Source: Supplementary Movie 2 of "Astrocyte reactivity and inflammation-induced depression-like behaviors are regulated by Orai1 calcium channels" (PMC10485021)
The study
The authors delete Orai1 in mouse astrocytes and examine calcium signalling, gene expression, metabolism, brain inflammation and behaviour, with or without systemic inflammation caused by injecting lipopolysaccharide (LPS) into the abdomen.

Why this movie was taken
It is the saline (no LPS) condition for astrocyte-specific Orai1 knockout mice, one of four combinations of genotype and injection. The exact knockout line is not stated for the movie. A virus with an astrocyte-specific promoter expresses the calcium sensor GCaMP6f (shown in grey, brighter when calcium rises) in hippocampal astrocytes. About a day after the saline injection, an acute brain slice was imaged by two-photon microscopy in the stratum radiatum of CA1, at room temperature. The authors measure soma, primary processes and distal branches separately. Single panel, 1 frame per second, clock 0 to 179 s. The scale bar is unlabelled; its length is not stated for the movie.

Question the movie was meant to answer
What spontaneous calcium activity, if any, do astrocytes lacking Orai1 show in a mouse not given LPS, and in which parts of the cell?

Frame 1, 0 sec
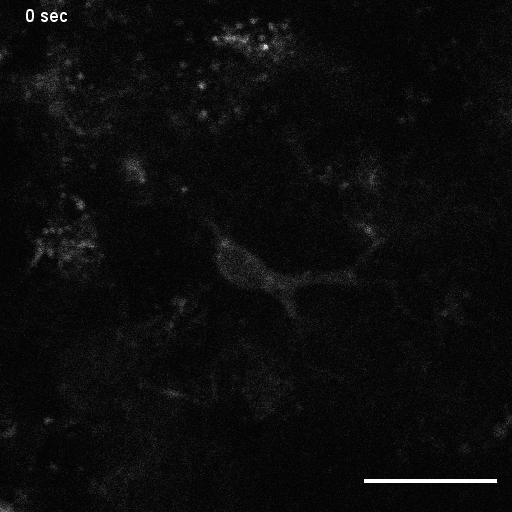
An astrocyte in the CA1 stratum radiatum sits here among pyramidal-cell dendrites and synapses, its soma giving off thick primary processes that divide into fine branches, most of them too thin or too far out of the focal plane to resolve. In astrocytes generally, transmitters acting on Gq-coupled receptors make IP3, which releases calcium from the endoplasmic reticulum; the emptied store is sensed by STIM proteins, which open Orai1 in the plasma membrane so that calcium enters and the store refills. Fine branches also have other entry routes and mitochondrial release, so brief local events might survive without Orai1. This knockout, from a mouse given saline, tests which spontaneous signals remain and where.

At the start the cell looks quiet: GCaMP6f is dim and fairly even through the elongated soma and the two main processes leaving its one end, as expected for low resting calcium. A distal stretch of the longer process is somewhat brighter, and clustered puncta lie in the neuropil away from this soma, probably fine branches of other astrocytes. One frame cannot separate raised calcium there from more sensor, thicker process in focus or autofluorescence; only change over time will.

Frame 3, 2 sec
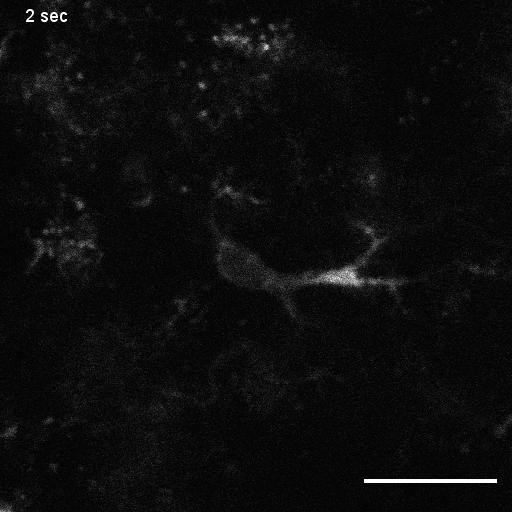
The astrocyte has started a local calcium rise in its longer primary process while its soma stays at rest. GCaMP6f brightens slightly at the fork of this process by 1 s, then about fivefold by 2 s, along with both daughter branches. The fork now outshines the thicker soma, which does not change. The fixed puncta elsewhere keep the same brightness and sharpness over these seconds, so a focus shift would not explain the flash; this is a real calcium rise.

The rise probably began at or near the fork, but one frame per second cannot show whether it started there or arrived from finer branches. IP3-driven release from the endoplasmic reticulum is a likely source, and a filled store can release without Orai1; entry through other channels is also possible. A cluster of fine branches beyond the soma's opposite end brightens too, perhaps independently. The bright distal spot noted at the start, near the end of the angled daughter, dims a little at 1 s and brightens modestly with the fork at 2 s, so it is taking part in the activity. A small patch in the neuropil, bright at 0 s, falls back within the same 2 s, as a brief calcium event ending would.

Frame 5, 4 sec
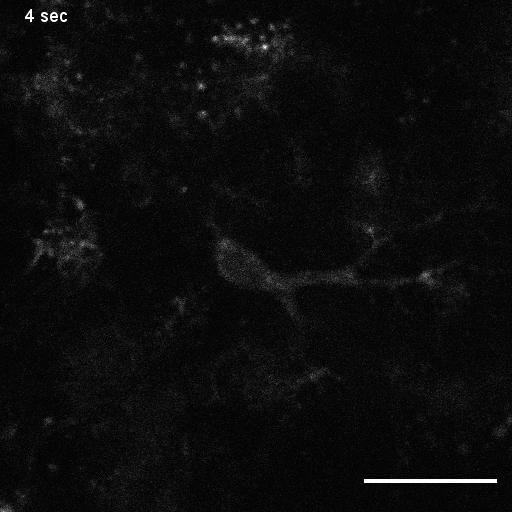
The fork of the longer primary process returns close to rest within about 2 s: GCaMP6f there is halved by 3 s and by 4 s barely exceeds the soma, which never lights up. The event stayed in the process, probably ended by SERCA pumping back into the endoplasmic reticulum, extrusion across the membrane, and diffusion. Calcium lost outward would normally be replaced partly through Orai1, but one event cannot show whether refilling is impaired.

A distal branch point on the straighter daughter process, nearly invisible at 2 s, appears at 3 s and is clear by 4 s, after the fork has passed its peak. This is a different site from the spot near the end of the angled daughter, which stays raised at 3 s and is dimming by 4 s. The order fits outward spread from the fork, perhaps by IP3 diffusion and renewed store release, but a second local rise could look the same at this frame rate. A side twig of the same daughter fades and another fine branch emerges over these seconds, while the soma and the fixed puncta hold steady, so these are probably local calcium changes rather than a shift of focus.

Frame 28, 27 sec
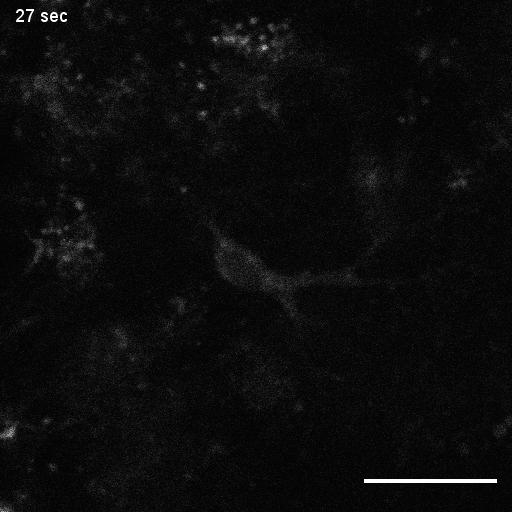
The astrocyte keeps producing brief calcium rises in separate parts of its branches while its soma and proximal process stay at rest. The distal branch point is dark by 6 s, lights up again at 23 s, peaks at 24 s and is dark by 26 s. Between them, a side twig of the same daughter, nearer the fork, lights at its base at 14 s, extends outward at 15 s and is gone by 18 s. A fine branch linked by a faint strand to the shorter primary process is also active: a spot on that strand shows at 5-6 s and the segment beyond it peaks at 8 s, then fires again at 24 s. Other fine branches in the neuropil, of unclear parentage, take turns too.

The soma and fixed puncta barely change while these sites switch independently. The unchanging puncta are probably autofluorescence or trapped sensor.

Distal signalling therefore persists without Orai1, probably through local IP3-driven release, mitochondrial release or other entry channels. The repeat at one site suggests its calcium source was still available or had recovered within about 20 s, but not which route supplied it. Without a control, normal frequency or size cannot be judged.

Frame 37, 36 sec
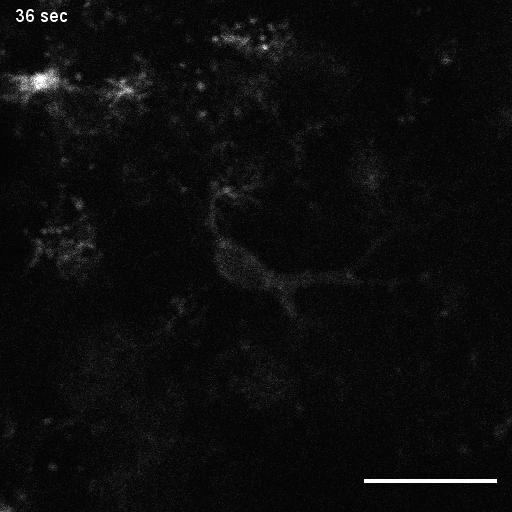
The astrocyte is now signalling through a different branch system, again without recruiting its soma. The angled daughter branch beyond the fork peaks at 29 s, with signal already running along its outer part; at 30 s its near part has fallen while the distal twigs are still lit, and it has largely faded by 31-32 s. The fork itself stays at rest, so this branch can start its own event, which seems to move outward. By 36 s a process at the soma's opposite end, previously only a faint stub, lights up with its terminal tuft. Faint signal in the tuft from 33 s, before the process changes, hints that calcium rose distally and spread inward, stopping at the soma. The active cluster seen beyond that end at 2 s occupied the same place, so it probably belonged to this cell.

Between 35 and 36 s, a distant patch and a star-shaped arbor, probably of another astrocyte, also brighten, the patch much more strongly. A shared transmitter trigger or chance could explain the timing; the unchanged soma argues against one wave crossing this cell.

Primary processes as well as distal branches thus remain active without Orai1. Strong buffering, dilution in the larger volume or insufficient IP3 might keep the soma silent, but that need not result from the knockout.

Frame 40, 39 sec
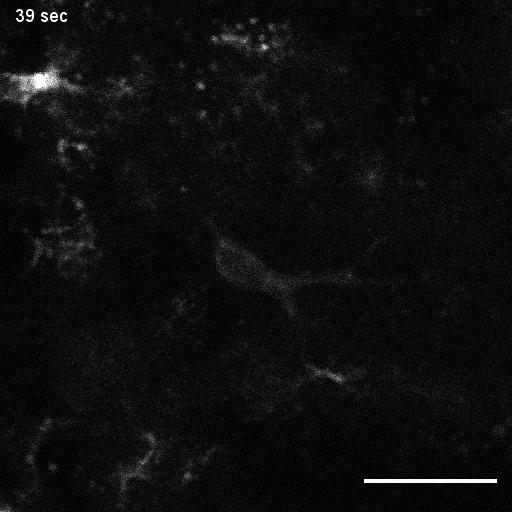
Several branch territories now signal one after another, while the central soma stays at rest. The process and tuft at its opposite end fade from 37 s and are nearly dark by 39 s, so that rise, like the earlier ones, lasted only seconds. A segment beyond the soma's shorter primary process lights as a spot at 37 s, lengthens toward that process by 38 s, and by 39 s has faint branches on both sides. It probably belongs to this cell, since a faint strand seems to link the two. Other branches, of unclear parentage, light and fade at different times farther below.

The distant patch behaves differently: it stays bright and broadens into a thick, tapering structure while the star-shaped arbor beside it dims. It is probably a neighbouring astrocyte's soma or main process. If so, large compartments can still hold a calcium rise for several seconds, presumably through store release or non-Orai1 entry, assuming that cell also lost Orai1. The central soma's silence then need not reflect the knockout.

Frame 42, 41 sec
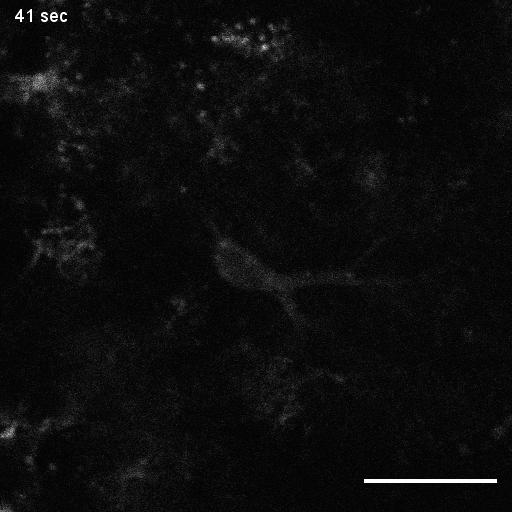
The active territory beyond the central astrocyte's shorter primary process is shifting its calcium into finer branches as the first segment recovers. GCaMP6f in that segment falls by 40 s and is almost at rest by 41 s, while a spot in the tuft to one side appears at 40 s and a dim mesh of twigs around it is clearer by 41 s. The order suggests outward spread, perhaps by IP3 diffusion and renewed store release, but separate local events could look the same at this frame rate. The primary process and soma show no rise, so the event still fails to spread inward.

The neighbouring astrocyte's thick compartment is now recovering too, dimming steadily over these 2 s but still above its surroundings. This shows that calcium clearance works there; pumps do that, so it says little about Orai1-dependent refilling. Elsewhere, a small cluster beyond the soma's opposite end and a distant branch brighten as other branches fade, so local signalling continues.

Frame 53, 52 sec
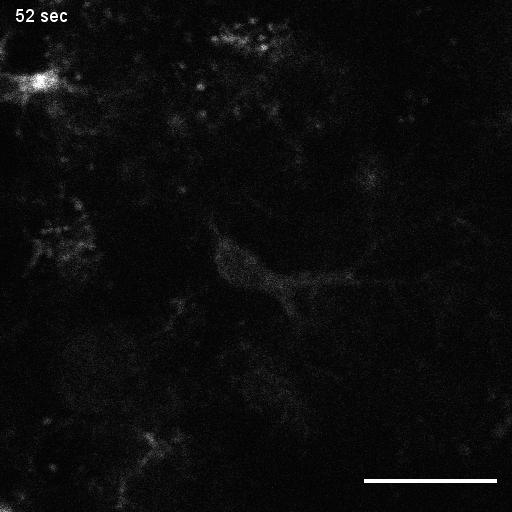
The neighbouring astrocyte's thick compartment fires a second calcium rise, so one event had not exhausted its calcium source. GCaMP6f there is nearly down to its surroundings by 45-46 s, a short side branch brightens at 48 s, and the compartment climbs by 50 s to well above its 41 s level at 52 s. The side branch may have started it, by IP3-driven release spreading inward. Recovery within seconds, if this cell also lacks Orai1, fits SERCA recapturing released calcium, a partly used store, or other entry; it does not show that refilling is normal.

The central astrocyte's soma stays at rest while its periphery signals. Activity in the cluster beyond its opposite end reaches nearer the soma by 45 s, then fades. A spot by the shorter primary process lights at 43 s and is gone by 45 s. At 48 s a distal point on the straighter daughter process, probably the one active earlier, flashes and is dim by 50 s, suggesting a recurrent hotspot.

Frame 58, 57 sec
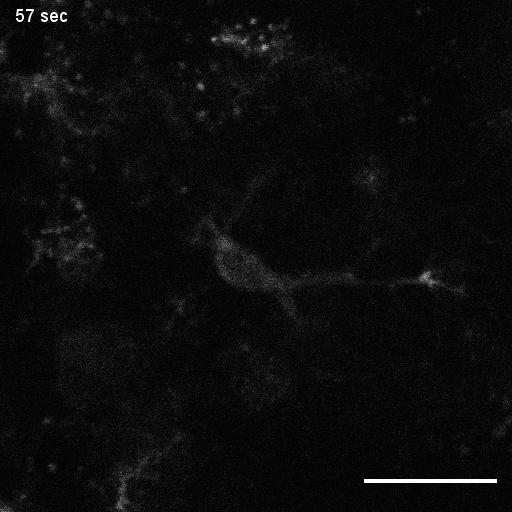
The neighbouring astrocyte clears its second calcium rise within a few seconds, while the central cell starts new ones at both ends and its soma begins to respond. The neighbour's thick compartment stays bright through 54 s, then GCaMP6f falls quickly to little above its surroundings by 57 s. A short plateau followed by fast decay suggests that release stopped and pumps took over. Sustained entry is not needed to explain it.

In the central astrocyte, a thin process leaving the soma's opposite end lights at 55 s, when the bases of the two primary processes also brighten briefly. A small tuft beside the thin process follows at 56 s, and the adjoining end of the soma rises with it. By 57 s that end is about 70% above rest and the rest of the soma is starting to follow, so calcium or IP3 from these fine processes has probably entered the cell body. This is the soma's first rise, and it happens without Orai1. Also at 57 s, the distal branch point on the straighter daughter process flashes with the segments on either side, though it was dark a second earlier. If this is the 48 s site, it fired again within about 9 s, so its calcium source recovers fast or is only partly used. The route that supplies it remains unknown.

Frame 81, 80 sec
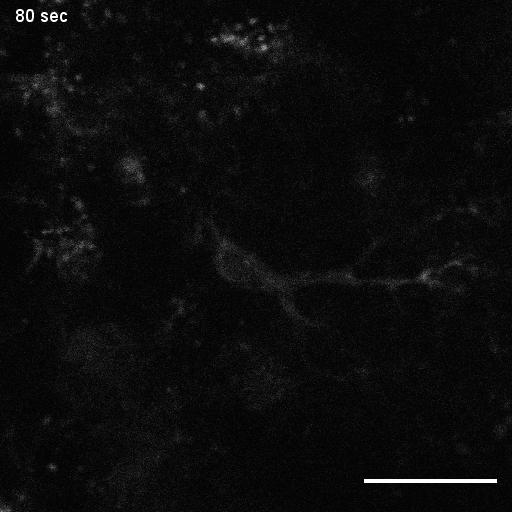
The central astrocyte lets its first somatic rise run briefly through the cell body, then returns to signalling in its branches. At 58 s GCaMP6f is raised across the whole soma, by roughly half over rest, while the end that led is already falling; by 59-60 s it is nearly over. The lead of that end supports inward spread from the fine processes there.

The distal hotspot is near rest at 60 s and fires again at 61 s with the angled daughter. At 62 s it peaks with its twigs and the nearby straighter daughter, and the end of the shorter primary process flares in the same second. All are near rest by 65 s. The fork between them rises only slightly, so a shared trigger or coincidence is more likely than one wave. At 78-79 s the hotspot fires once more, with fine twigs beyond it and a modest rise toward the fork, and is already falling at 80 s. The soma stays at rest through these events.

Beyond the soma's opposite end, a patch of fine processes peaks at 66 s, fades by 72 s and returns at 80 s at about 60% of its first height. A smaller trigger or incomplete refilling could explain the weaker repeat. Farther out, probably in the neighbouring astrocyte, a thick compartment is bright at 65 s, and a spot on its adjoining process peaks at 68 s, consistent with outward spread or two separate releases.

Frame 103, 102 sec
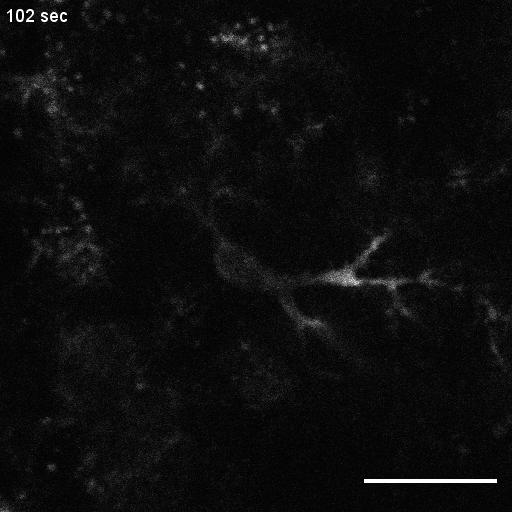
The central astrocyte moves from local rises to its broadest event so far, which starts at the distal hotspot and travels inward to the fork, without recruiting the soma. First, at 83 s, the angled daughter and a faint strip at the soma's opposite end rise briefly. The fork then lights almost alone at 87 s and is back to rest by 88 s. The outer part of the angled daughter follows at 95 s, then the process at the soma's opposite end at 98-100 s.

Meanwhile the hotspot on the straighter daughter starts to rise at 99 s and is intense at 100 s. At 101 s signal fills the straighter daughter and its side twig, and by 102 s GCaMP6f peaks at the fork and is climbing in the angled daughter, while the hotspot is already falling. This order fits IP3 diffusion with renewed store release moving inward along the branch, the reverse of the fork-first order at 2-4 s. The stretch next to the soma rises only modestly, so the wave fades there.

The end of the shorter primary process also rises at 102 s. As the soma between them stays silent, a shared transmitter trigger or coincidence is more likely for that process than one wave. A fork event larger than the one 15 s before argues against local store exhaustion without Orai1, though other entry could contribute.

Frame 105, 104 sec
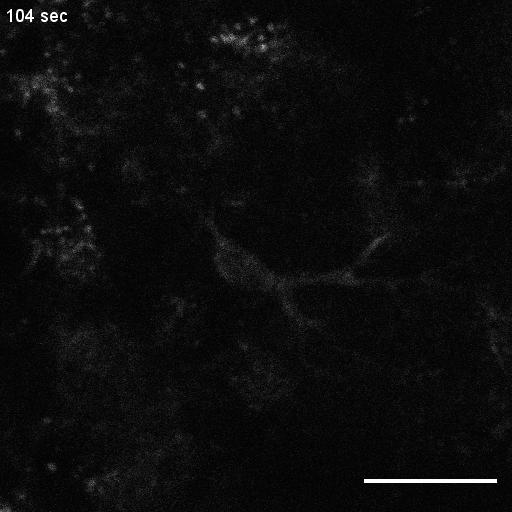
The central astrocyte ends its broad event within about 2 s and keeps it out of the soma, so fast clearance survives without Orai1, as expected if SERCA and membrane pumps do the work. GCaMP6f falls sharply at the fork and along the straighter daughter by 103 s and is near rest by 104 s. The shorter primary process dims over the same 2 s, which fits a brief shared trigger but does not prove it.

The angled daughter lags: it stays bright at 103 s, outshining the fork, and is still slightly raised at 104 s. A faint haze appears at its tip at 103 s and extends farther outward at 104 s, probably unresolved fine branchlets. Outward spread of IP3 or calcium from the fork could explain this order, as could longer local release or slower clearance in that branch.

Beyond the straighter daughter, a separate branch segment peaks at 103 s and fades. Refilling through Orai1 would matter after such an event, so this decay does not test it; a later response from the fork would be more informative.

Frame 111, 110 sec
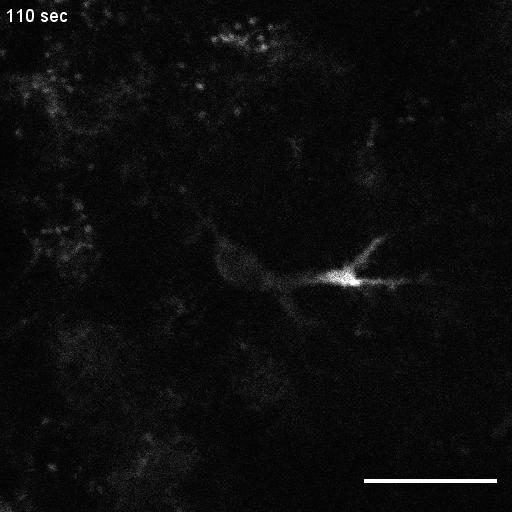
The central astrocyte fires its fork again about 8 s after the broad event, so this site recovers quickly without Orai1. The angled daughter returns to near rest by 105 s, and the fork stays low until it brightens by 109 s. By 110 s GCaMP6f is intense there, with both daughters raised and the distal hotspot still almost at rest. This order favours a start at or near the fork with outward spread, unlike the inward sweep at 99-102 s, though unresolved branchlets could have triggered it. SERCA recapture, a store only partly used, or other entry could each support so early a repeat.

The rise fades toward the soma, which stays at rest, perhaps because IP3 or release is too weak there. The shorter primary process also stays quiet up to 110 s, so the fork does not need a simultaneous trigger shared with it.

Beyond the angled daughter, the haze declines together with that branch and is nearly gone by 106 s, as expected if fine branchlets there shared its event. A short segment near the soma peaks at 106 s and fades by 107 s, another isolated local event.

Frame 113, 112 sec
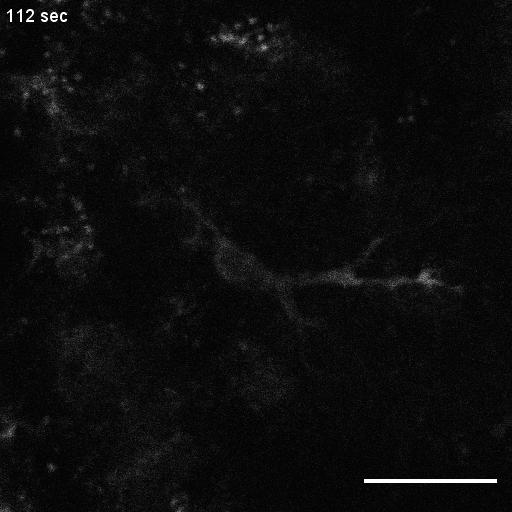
The central astrocyte passes its fork event outward along the straighter daughter while the fork recovers. The fork stays bright at 111 s, when the straighter daughter, the distal branch point and a side twig between them light up. By 112 s GCaMP6f at the fork has lost most of its rise, though it remains well above rest, and the twig has nearly gone dark. The branch point is still climbing slightly and is now the brightest part of the cell, with faint signal farther toward the tip.

The fork-then-branch-point order resembles that at 2-4 s and is the reverse of the sweep at 99-102 s. The same branch thus seems able to carry calcium events in either direction, starting wherever release is first triggered. IP3 diffusion with renewed store release at the hotspot could carry it without Orai1, though separate triggering remains possible. The angled daughter, raised with the fork, falls back without passing the event on, so spread favours one branch this time.

At the soma's opposite end, the thin process and its twigs rise modestly from 111 s. The soma is at most slightly brighter, so neither signal clearly invades it.

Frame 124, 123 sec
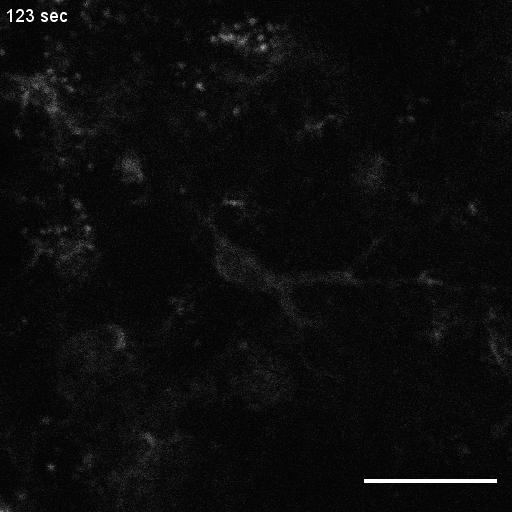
The central astrocyte raises calcium in its soma for the second time and about three times as strongly as at 58 s, so this cell body can respond without Orai1. GCaMP6f starts to rise along one edge of the soma at 117 s, in the same second that a spot lights on a fine process close by. At 118 s the soma peaks, still strongest along that edge, and a looping fine process at its opposite end is lit too. It has fallen substantially by 119 s and is near rest by 121 s. Because the edge is active from the first second, store release may have begun within the soma, or input arrived there out of the focal plane; the loop lights later and is unlikely to be the first cause. The fast decay fits SERCA and membrane pumps.

The shorter primary process fires first, at its end at 113 s and at its base at 114 s, so calcium moves inward but stops short of the soma, and it is quiet by 115-116 s. The long fork fired a few seconds earlier. In mouse cortex, astrocyte somas respond when more than about a quarter of the arbor is active (PMC11649242); recent activity in both primary processes might have helped here, but one event cannot show it.

Peripheral signalling continues: a spot beyond the straighter daughter appears by 118 s, gains an arm toward that daughter by 121 s, then fades, and the recurrent hotspot rises again at 123 s.

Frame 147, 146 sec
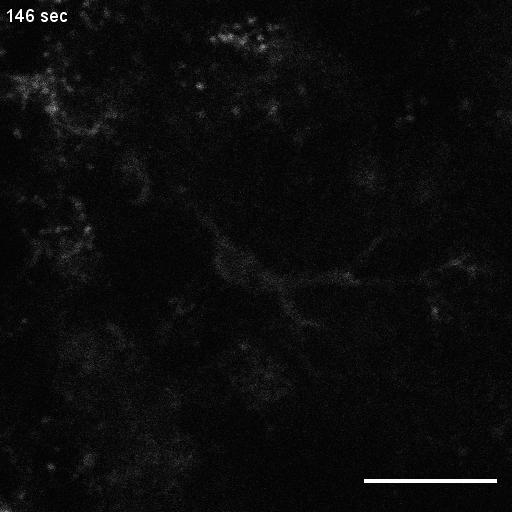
The central astrocyte goes through a quieter spell: its soma stays at rest and its fork shows only a weak flicker at 133 s, while smaller rises continue in its branches. The hotspot peaks at 124 s and is dark by 126 s. The angled daughter brightens at 128 s and again at 130 s without the fork. A short stretch just beyond the shorter primary process lights at 134-135 s, and the end of that process follows at 136-137 s before both fade by 138 s, an order that suggests inward spread from the branchlets. By 146 s GCaMP6f rises in twigs on either side of the hotspot but not at the hotspot itself, so branchlets there can probably start events without that trigger zone.

A curved patch of processes beyond the soma's opposite end, bright at 123 s, is dim by 127 s, peaks again at 132 s to about the same height, and rises more strongly at 140-141 s. These repeats 8-9 s apart argue against progressive store depletion there without Orai1, though other entry could help. A process farther out is bright with it at 141-142 s, suggesting a shared transmitter trigger or coincidence.

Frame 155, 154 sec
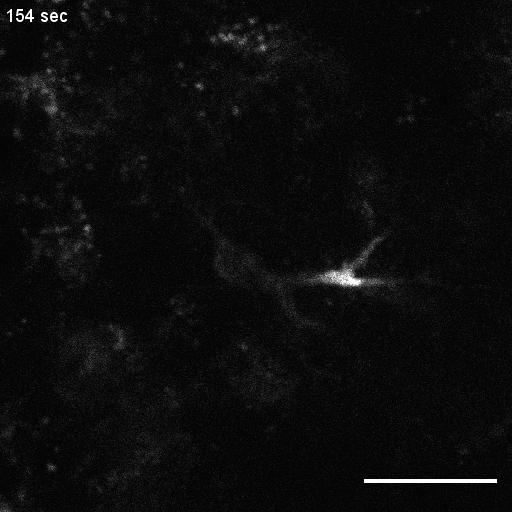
The central astrocyte ends its quiet spell with a strong fork event, so this site can still mount a large calcium rise without Orai1 after about 40 s with only a weak flicker there. GCaMP6f at the fork sits slightly above rest from 149 to 152 s, jumps at 153 s and is intense by 154 s, with the near part of the straighter daughter and then the angled daughter brightening. The low foot before the jump could be small local release building toward a threshold. A curled fine branch beyond the angled daughter is already lit at 153 s, while the daughter between them is still dim. Simple outward spread is therefore unlikely for that branch; it may have helped trigger the fork, or both may share a transmitter input. The rise fades toward the soma, which stays at rest. Store release is the likely source, with refilling through other routes possible.

Earlier, the end of the shorter primary process fires at 147 s and recovers by 149 s, again without the soma. The twigs around the hotspot also fade by 149 s, before the fork rises, so their event probably did not spread into it.

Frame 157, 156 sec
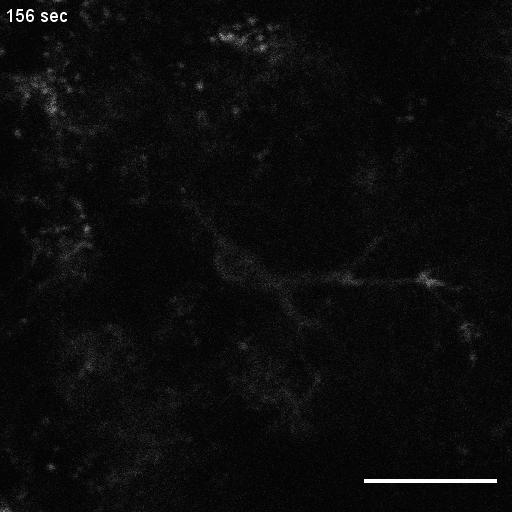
The central astrocyte shuts down its fork event within about 2 s while its distal hotspot becomes the brightest part of the cell. GCaMP6f at the fork falls to about a quarter of its rise by 155 s, with the angled daughter fading alongside it, and is only slightly raised at 156 s. The branch point on the straighter daughter is barely visible at 155 s but clear at 156 s, as are twigs curving beyond it. This repeats the fork-then-hotspot order of 110-112 s, so outward spread by IP3 and renewed store release is plausible without Orai1, though separate triggering is not excluded. The soma again stays at rest.

Fine processes beyond the shorter primary process and at the soma's opposite end also become clearer at 156 s. The fixed puncta keep their brightness and sharpness across these seconds, so an abrupt focus shift is unlikely; small separate calcium rises in fine branches are the simpler reading.

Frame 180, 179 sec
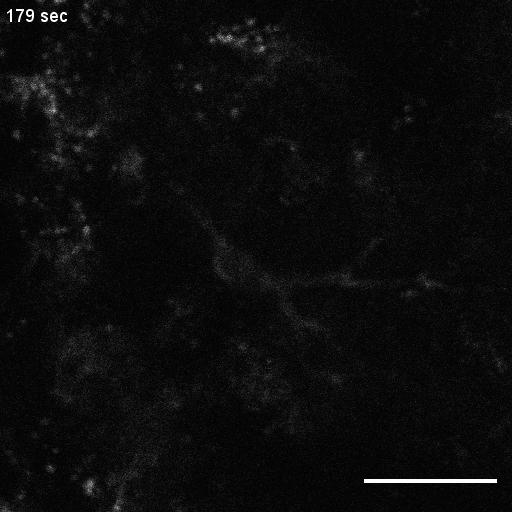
The central astrocyte ends the movie with another strong fork event, so its longer primary process keeps its capacity for large calcium rises without Orai1 to the last seconds. The hotspot, active through 157 s, is back to rest by 160 s and fires strongly alone at 166 s, with little change at the fork. From 166 s fine processes next to the soma's opposite end rise, peak at 168 s and fade by 171 s, and a neighbouring process at that end brightens at 172-173 s. Neither recruits the soma, perhaps because too little IP3 reaches it.

At 176 s the fork lights intensely from near rest, with the angled daughter and the start of the straighter one, about 22 s after its previous event. It is falling at 177 s and near rest by 179 s, when the hotspot is modestly raised; its delay again fits outward spread, though weak. The end of the shorter primary process starts at 177 s and its base flares at 178 s, so that event moves inward, as at 113-114 s, and stops short of the soma. Both primary processes following each other within seconds suggests a shared input or coincidence.

Over 3 minutes, then, spontaneous activity without Orai1 is frequent in distal branches and in primary processes, and reaches this soma only twice. Store release with non-Orai1 refilling probably sustains it, but whether it is reduced needs the control.

